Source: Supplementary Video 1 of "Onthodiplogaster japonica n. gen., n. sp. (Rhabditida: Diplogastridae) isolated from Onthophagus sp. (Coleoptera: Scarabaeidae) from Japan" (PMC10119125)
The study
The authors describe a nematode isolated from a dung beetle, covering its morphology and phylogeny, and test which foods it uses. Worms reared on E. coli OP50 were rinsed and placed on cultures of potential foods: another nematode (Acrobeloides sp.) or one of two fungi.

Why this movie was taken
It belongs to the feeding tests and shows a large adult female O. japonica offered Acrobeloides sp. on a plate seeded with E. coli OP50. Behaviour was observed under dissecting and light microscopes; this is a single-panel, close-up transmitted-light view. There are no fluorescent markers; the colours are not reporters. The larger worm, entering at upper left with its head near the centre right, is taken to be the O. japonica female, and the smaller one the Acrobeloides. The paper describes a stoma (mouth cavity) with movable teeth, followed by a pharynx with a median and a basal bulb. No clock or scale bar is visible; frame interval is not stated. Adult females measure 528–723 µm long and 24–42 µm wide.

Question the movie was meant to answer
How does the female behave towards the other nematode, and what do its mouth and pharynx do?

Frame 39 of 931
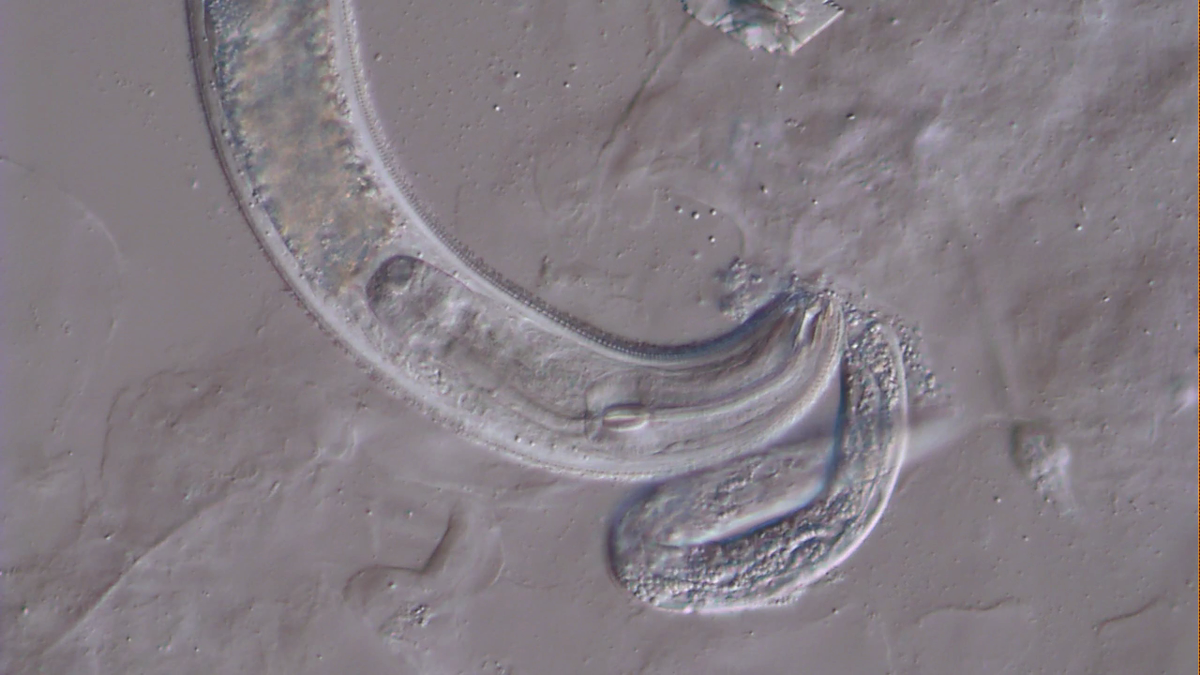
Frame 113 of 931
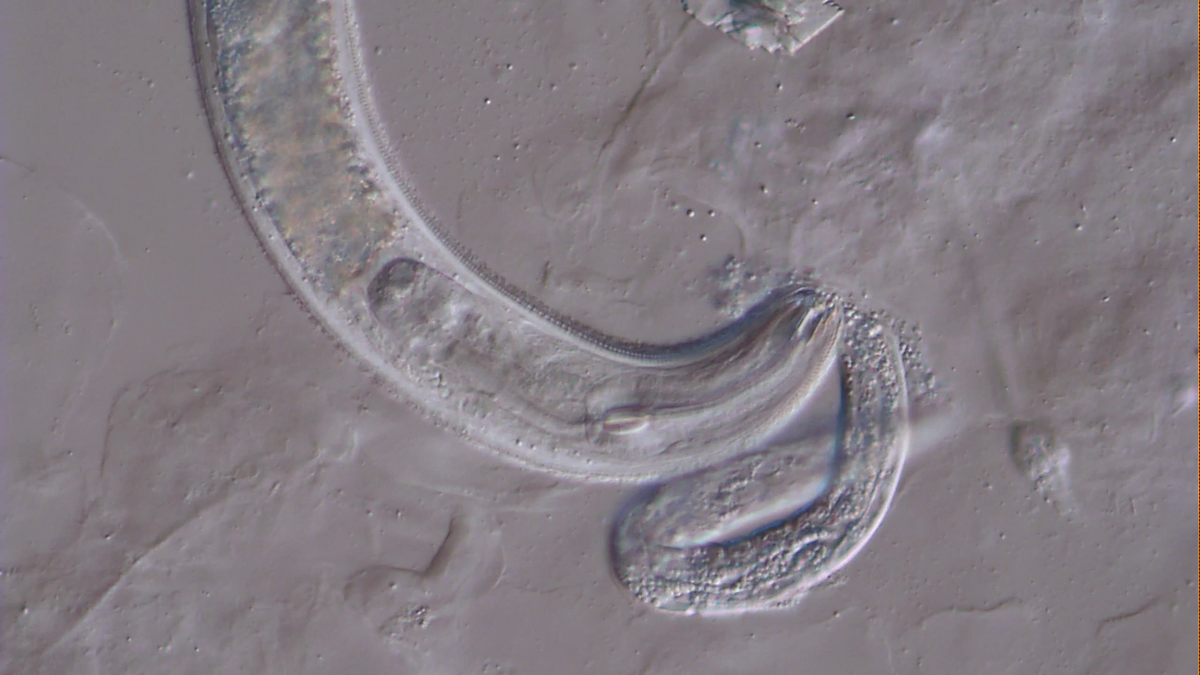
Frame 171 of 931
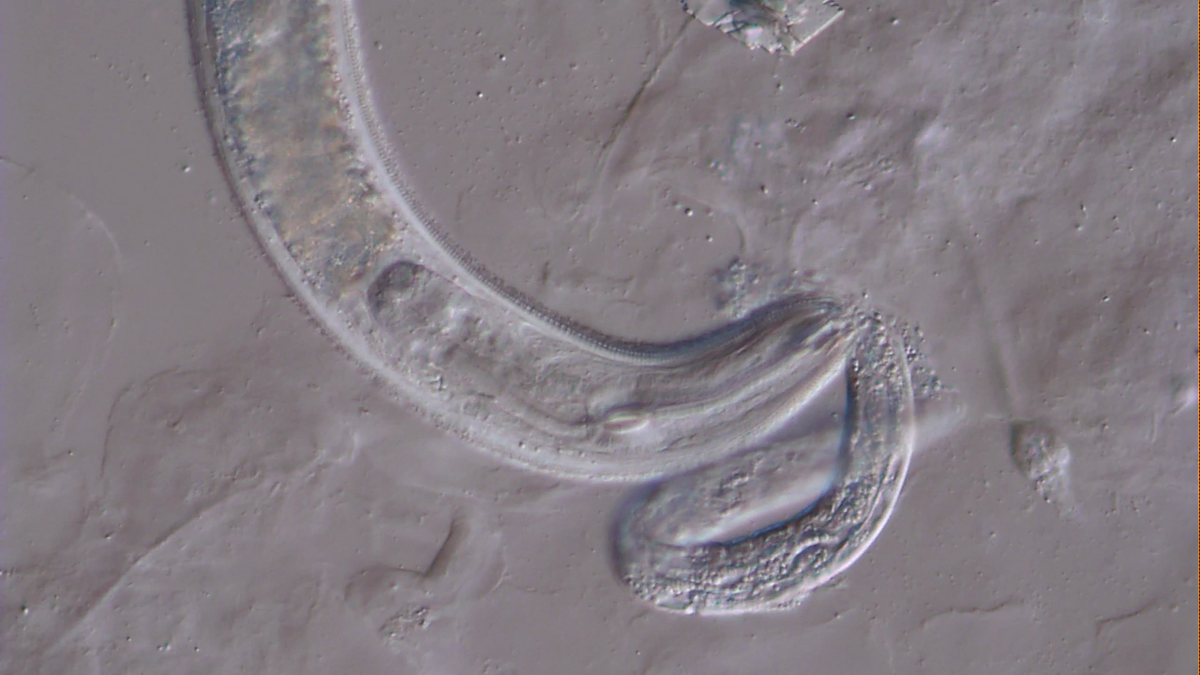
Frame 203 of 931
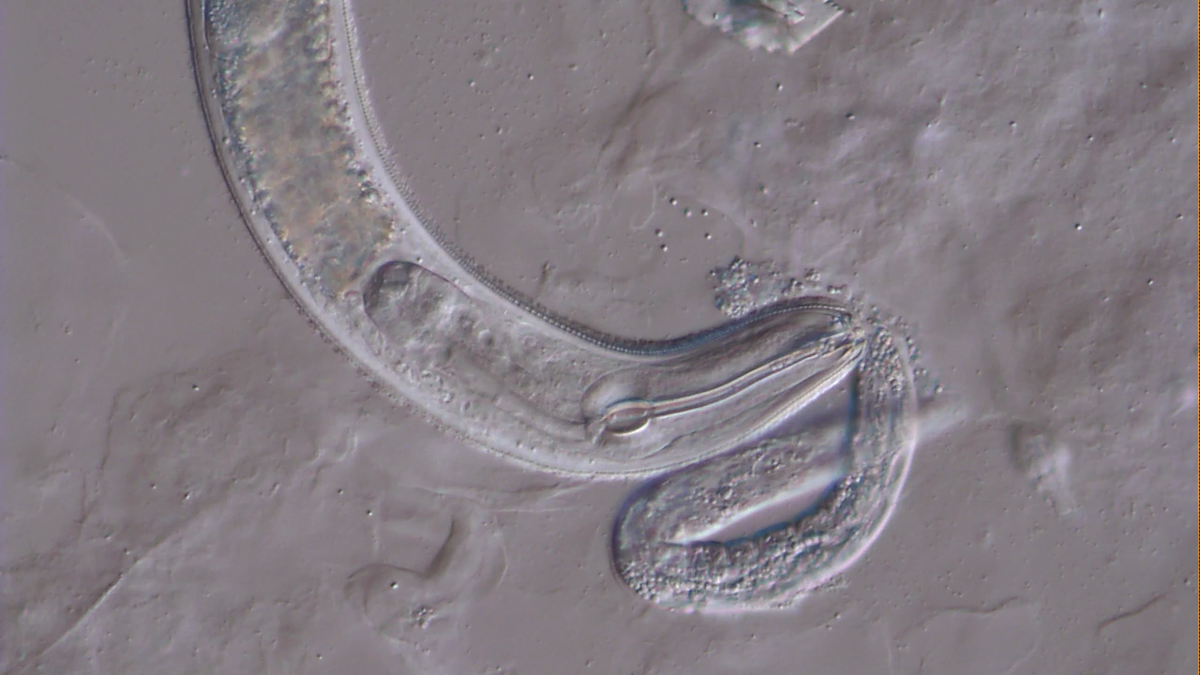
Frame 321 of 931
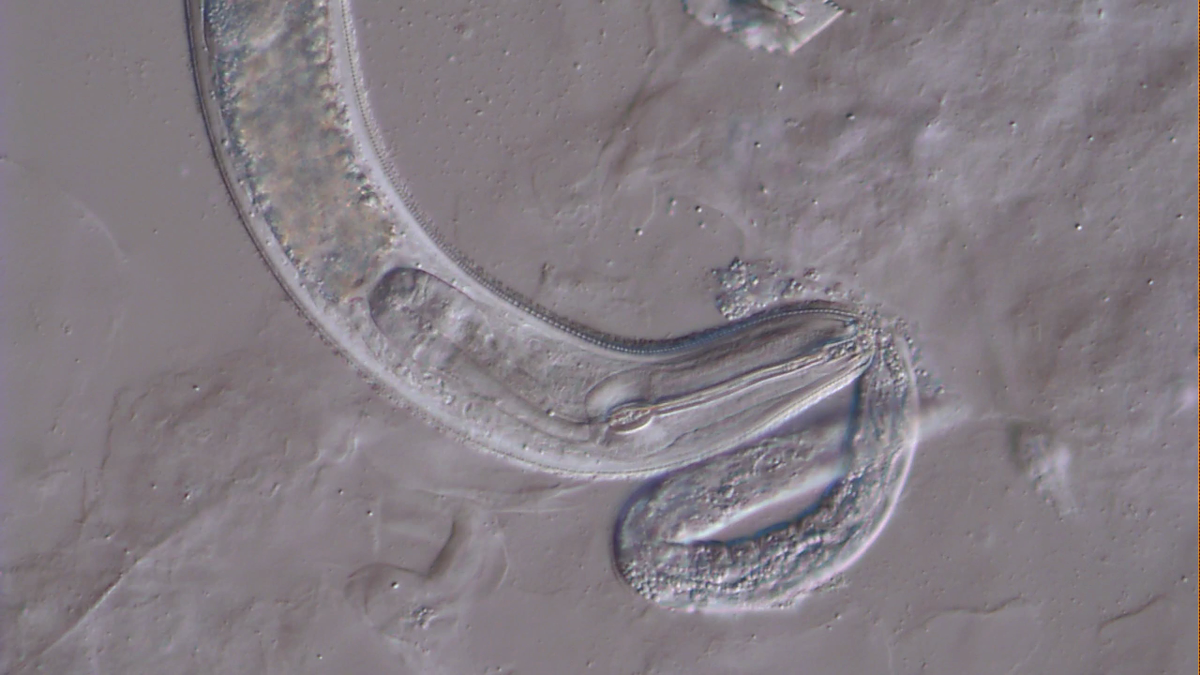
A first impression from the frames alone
Pump stroke length changes several-fold when prey granules enter the pharynx. Seen: strokes before about frame 150 are brief (about 13 frames) and carry no visible granules. From about 183 to 469 the same lumen stays open for 30–50 frames per stroke, holds a wide plateau around visible granules, and closes abruptly. Later strokes are still long but are separated by closed rests of up to about 115 frames. Known: nematode pumping is usually treated as stereotyped, with food and transmitters changing mainly its rate. Inference: stroke duration and inter-stroke rest appear to be set separately here. Duration may follow mechanical load or sensory detection of particles, while rest may follow supply or satiety. The late strokes are long but nearly empty, which argues against particle load alone setting duration.

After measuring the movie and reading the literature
Predatory worm's throat strokes lengthen threefold during prey-sucking
In one filmed roundworm feeding on another, ten of ten complete throat strokes after prey granules first flowed in were about two to four times longer than the three strokes before, mainly because the throat opened more slowly and stayed open longer; the cause was not tested.

A predatory nematode feeds by pumping: radial muscle opens the front pharynx, drawing material in, and relaxation closes it, pushing the load backward. The tests that would give a cause (recordings of nerve or muscle, fluids of set viscosity, more females) cannot be run on these films, so only the timing is established here.

The timing is clear. Tracking the bulb wall gave 13 complete strokes. Three of three before frame 150 last 9-10 frames at half height; ten of ten from frame 187 last 18-42, median 27. Opening takes 10-14 frames instead of 4-6 and the plateau 11-30 instead of 5-6. Closing slows too, but stays brief. Granules first enter in the stroke that first becomes long, later fill the bulb, and pass as strings into the isthmus. All this is one animal and one transition.

The first reading needs correction. Rests were already long at the start (68, 33, 40 frames), shortened to 11-37 during feeding, then grew to 76 and 129. Between about 249 and 469 the channel never fully collapses between strokes. Duration and rest are not shown to be set separately: longer strokes tend to precede shorter rests (rho -0.60, n=12), partly because early and feeding phases differ.

Refocusing coincided with the switch and could hide early granules, but late strokes remain long at near-early sharpness. A playback change would have stretched rests too.

In movie S2, with the same prey species, 0 of 33 scored strokes reached 18 frames. The switch therefore did not repeat in the only other scoreable film. Stroke length varies there as well (4.7-17.6), so it is not fixed even without the switch.

The likeliest reading, inferred, is suction of leaked contents slowed by thick material. N. acaloleptae keeps its stoma open and moves only the pharynx to suck such contents (PMC4873264), and the source authors liken O. japonica to it. Their legend already calls the movement in this film slow. Left as new is the measured change and the phases that carry it.

Evidence against: granule index tracks duration only weakly (p=0.09), and granules lay beside the mouth before the switch. Long strokes with few bulb granules do not exclude load either, because granules pack the mouth to about 801 and sit in the isthmus to 685. Only the last stroke, with a clearer mouth, hints at a retained setting. Pharyngeal recordings in several females sucking defined fluids, with and without beads, would decide.

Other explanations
1. Pure mechanical load or narrowed inlet, no neural change (about 20%). For: slow opening, packed stoma, channel partly open between strokes, closing slowest (5.2-6.2 frames) in strokes 6-10. Against: strokes 12-13 stay long with few bulb particles; the mouth is less packed at 829 than at 801.
2. Pure neural or neuromodulatory change, duration and rest set separately (about 8%). For: long strokes outlast most visible bulb granules; in S2 rest and duration rise together (rho 0.58 and 0.64, n=29 rests), which S1 does not show. Against: in S1 they are negatively related (rho -0.60, p=0.039, n=12), not independent; no neural readout.
3. Squeezed, tiring or sated animal (about 7%). For: rests lengthen and duration falls 33.5, 23.5, 18.4 over strokes 10-12. Against: stroke 13 recovers to 27.6 frames, its bulb opening is not reduced (8.8 px, part drift) and the head moves.
4. Refocus artefact (<3%). Against: durations stay long when sharpness returns near the early value.
5. Playback change or splice (<3%). Against: phases do not scale together; motion is continuous at 177-191. Original speed is not recorded.

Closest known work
PMC4873264 (opened in passages; Neodiplogaster acaloleptae) is nearest. Same: a predator sucks leaked prey contents with the stoma held open, moving only the pharynx; the anterior pharynx opens, then closes as the posterior opens. Left as new here: a measured two- to fourfold lengthening of strokes within one feeding bout, and which phases carry it, in one O. japonica female.
PMC5677172 (opened in passages; Pristionchus pacificus): pumping slows in predation, with serotonin coordinating tooth and pump. Differs: rates and intervals scored from relaxation, not open-phase duration during prey ingestion.
PMC12002347 (opened in passages; C. elegans model): plateau potentials hold the corpus open and M3 input ends them; I5 loss shortens pump duration. So variable stroke duration is known; no prey or particles.
Abstracts only, not opened: PMC5296638, PMC8022940, PMC4791602.

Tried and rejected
Ventral cuticle as a drift reference: tracker jumped edges, unused, so amplitudes contain drift. Granule index by texture: confounded by focus and wall texture; correlation inconclusive. S2 by principal components: about 130-195 left unscored, and the 17.6-frame stroke overlaps a refocus or posture event. Independent control of duration and rest: not supported by the S1 correlation. Focus and playback artefacts: examined, rejected as the cause of longer strokes.

